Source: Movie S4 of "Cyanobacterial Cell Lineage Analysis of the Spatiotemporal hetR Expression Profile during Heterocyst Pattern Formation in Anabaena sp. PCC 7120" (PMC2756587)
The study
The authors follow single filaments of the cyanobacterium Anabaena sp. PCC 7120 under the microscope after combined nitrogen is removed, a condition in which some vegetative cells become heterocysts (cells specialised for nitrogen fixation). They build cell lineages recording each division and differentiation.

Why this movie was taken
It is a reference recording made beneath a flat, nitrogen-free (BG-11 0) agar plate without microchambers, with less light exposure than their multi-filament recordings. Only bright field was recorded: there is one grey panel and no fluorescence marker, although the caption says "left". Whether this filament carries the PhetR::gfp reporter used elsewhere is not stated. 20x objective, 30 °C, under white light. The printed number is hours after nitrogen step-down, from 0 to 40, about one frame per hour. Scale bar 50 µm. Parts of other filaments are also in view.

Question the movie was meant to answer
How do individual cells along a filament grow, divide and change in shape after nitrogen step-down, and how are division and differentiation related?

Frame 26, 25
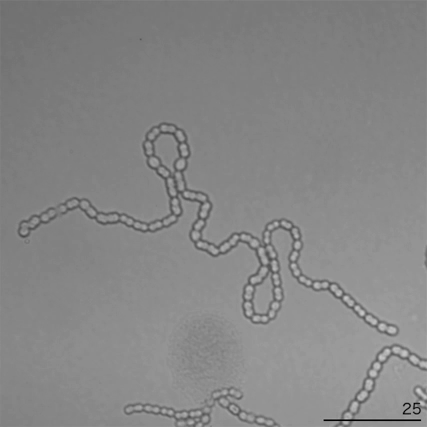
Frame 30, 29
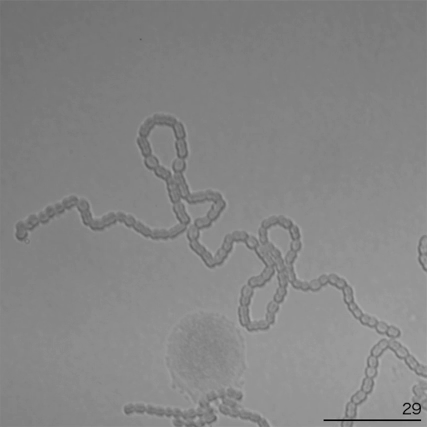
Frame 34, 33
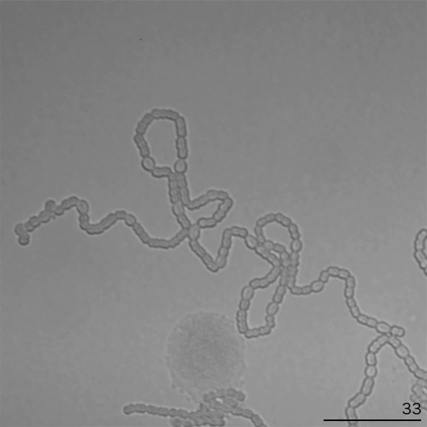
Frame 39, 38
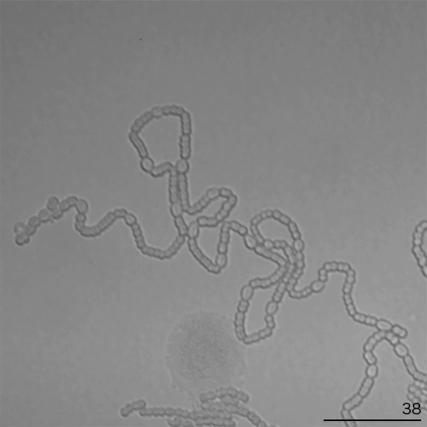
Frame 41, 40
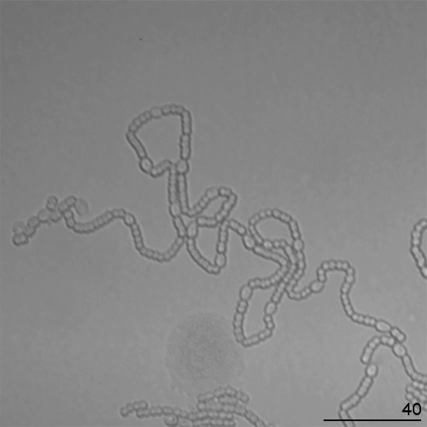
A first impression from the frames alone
Second-round heterocyst candidates arise only at the midpoint of the longest gaps. Seen: smooth, broad, pale, undivided cells become recognisable about 47-50% of the way along gaps of roughly 65-90 µm, while gaps of roughly 35-60 µm gain none. Established: PatS- and HetN-derived inhibitors spread from existing heterocysts, and new ones intercalate as gaps grow. Inference: there may be a threshold gap length, and the precise centring suggests that both flanking proheterocysts already inhibit with similar strength, only about 10 h after becoming recognisable.

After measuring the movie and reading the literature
New nitrogen-fixing cells fill mid-gap in longest gaps
In one cyanobacterial filament, four later nitrogen-fixing cells arose close to the middle of the four longest of eleven stretches between earlier ones, which is the textbook way this pattern is maintained and is already drawn, though not discussed, in the paper's own lineage chart.

What could not be tested comes first. This movie has no reporter and no mutant, so neither the inhibitor nor equal strength of the two flanks was tested, and the length rule was measured in one filament only.

When Anabaena loses its nitrogen source, some cells become heterocysts and stop dividing. Neighbours keep growing, so gaps widen and must be filled. The first reader proposed that late candidates appear only at the midpoints of the longest gaps.

What was seen holds. In frame 38, 4 of 4 candidates lie in the four longest of eleven gaps (63-89 µm against 35-62 µm), at 45-49% of their length. Those gaps were already the longest of ten measured in frame 29. The authors' lineage of this movie, Figure S2D, marks what I match by order as the same four cells as heterocysts from 30.8-32.8 h. At 30.5 h, just before, these gaps held 10-16 cells and the other seven 6-9.

The margins are thin: 63 against 62 µm, and 10 against 9 cells. At the onset of the last two, a 10-cell gap filled while three 12-cell gaps stayed empty. This is a preference for long gaps, not a demonstrated threshold. The empty 62 µm gap gains a heterocyst in the lineage at 39.8 h, at 42%, although I could not see it in frame 41.

The four are central: p=0.0003 against any cell in the gap. Most of that follows from simply keeping clear of both ends; with four cells barred at each side, an assumed number, p=0.026. All ten intercalations of this filament together do not beat that null (p=0.27), because the first four were off-centre. In Movie S3's lineage, five late intercalations lie at 34-54% (p=0.04). In S1, eight in gaps up to 30 cells are central (p=0.005), six in larger gaps are not, and all fourteen give p=0.07. These splits were made after seeing the data.

Inference: growth widens gaps and a cell far from both flanks differentiates. Symmetric exclusion, peptide inhibitors and a nitrogen-product gradient would look alike. 'Second round' is loose, since onsets run almost continuously from 21.7 to 32.8 h. Flanks were 4-11 h past onset, not uniformly 10 h.

The source plots these events but, in the text I read, does not discuss their place within gaps; its interval plot covers two other filaments. The rule is known: PMC9410556 states that new heterocysts differentiate in the middle of intervals as filaments grow; PMC6463045 describes growth-driven insertion. Only the numbers for this filament are new.

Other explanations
1. Symmetric exclusion only: each flank bars about 4 cells and any other cell can differentiate. For: explains most of the centring, and all 10 intercalations here fit it (p=0.27). Against: the four are tighter, 0.035 against 0.093 expected, p=0.026; small S1 gaps 0.068 against 0.141, p=0.005; S3 p=0.04. About 25% that it suffices.
2. Nitrogen-product gradient rather than PatS/HetN peptide: same geometry; not separable here. About 30% contribution.
3. Late tail of the first round. For: onsets run almost continuously from 21.7 to 32.8 h. Against: each of the four arises between two cells already scored. About 40%; 'second-round' is a label.
4. Cell-cycle cause. Does not predict the centre or long gaps; not tested. About 10%.
5. Focus, overlap or undivided vegetative cells. Against: persistent across focus states and scored independently by the authors. Below 3%.

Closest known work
PMC9410556 (opened at matching passages) is nearest: as division increases the distance between heterocysts, 'new heterocysts differentiate in the middle of the intervals between previously existing heterocysts'. Same: the rule. Differs: stated in an introduction to a model; no single-gap lineage measurement in the passages read. Left as new: only numbers for one filament.
PMC2756587 (source, opened): same events in S2D; does not analyse mid-gap position in the text read.
PMC6463045 (opened at matching passages): review; differentiation when growth increases the distance between two heterocysts, inhibitors made by prospective heterocysts. Differs: no centring measure in the passages read.
PMC4382288, PMC10805033, PMC6160991 (search opening only, not opened): related hetR, clock and spacing work.

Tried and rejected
- Sharp length threshold: 62 µm empty, 63 µm filled; 45 against 47.5 µm at frame 29; 12-cell gaps empty while a 10-cell gap filled.
- A fifth midpoint candidate at (128,219) in frame 38: visible by frame 29, scored at 27.8 h at 33% of a 23-cell gap, so earlier and off-centre.
- Seeing cell 195 in the 62 µm gap in frame 41: not distinguishable in bright field.
- Centring as a property of all intercalations here: failed (p=0.27 with four cells barred; first four p=0.22 even against any cell).
- GFP panel of S3: looked at, not quantified.
- Not run: inhibitor mutants, hetR reporter, repeat tracing for error, length rule in other filaments.

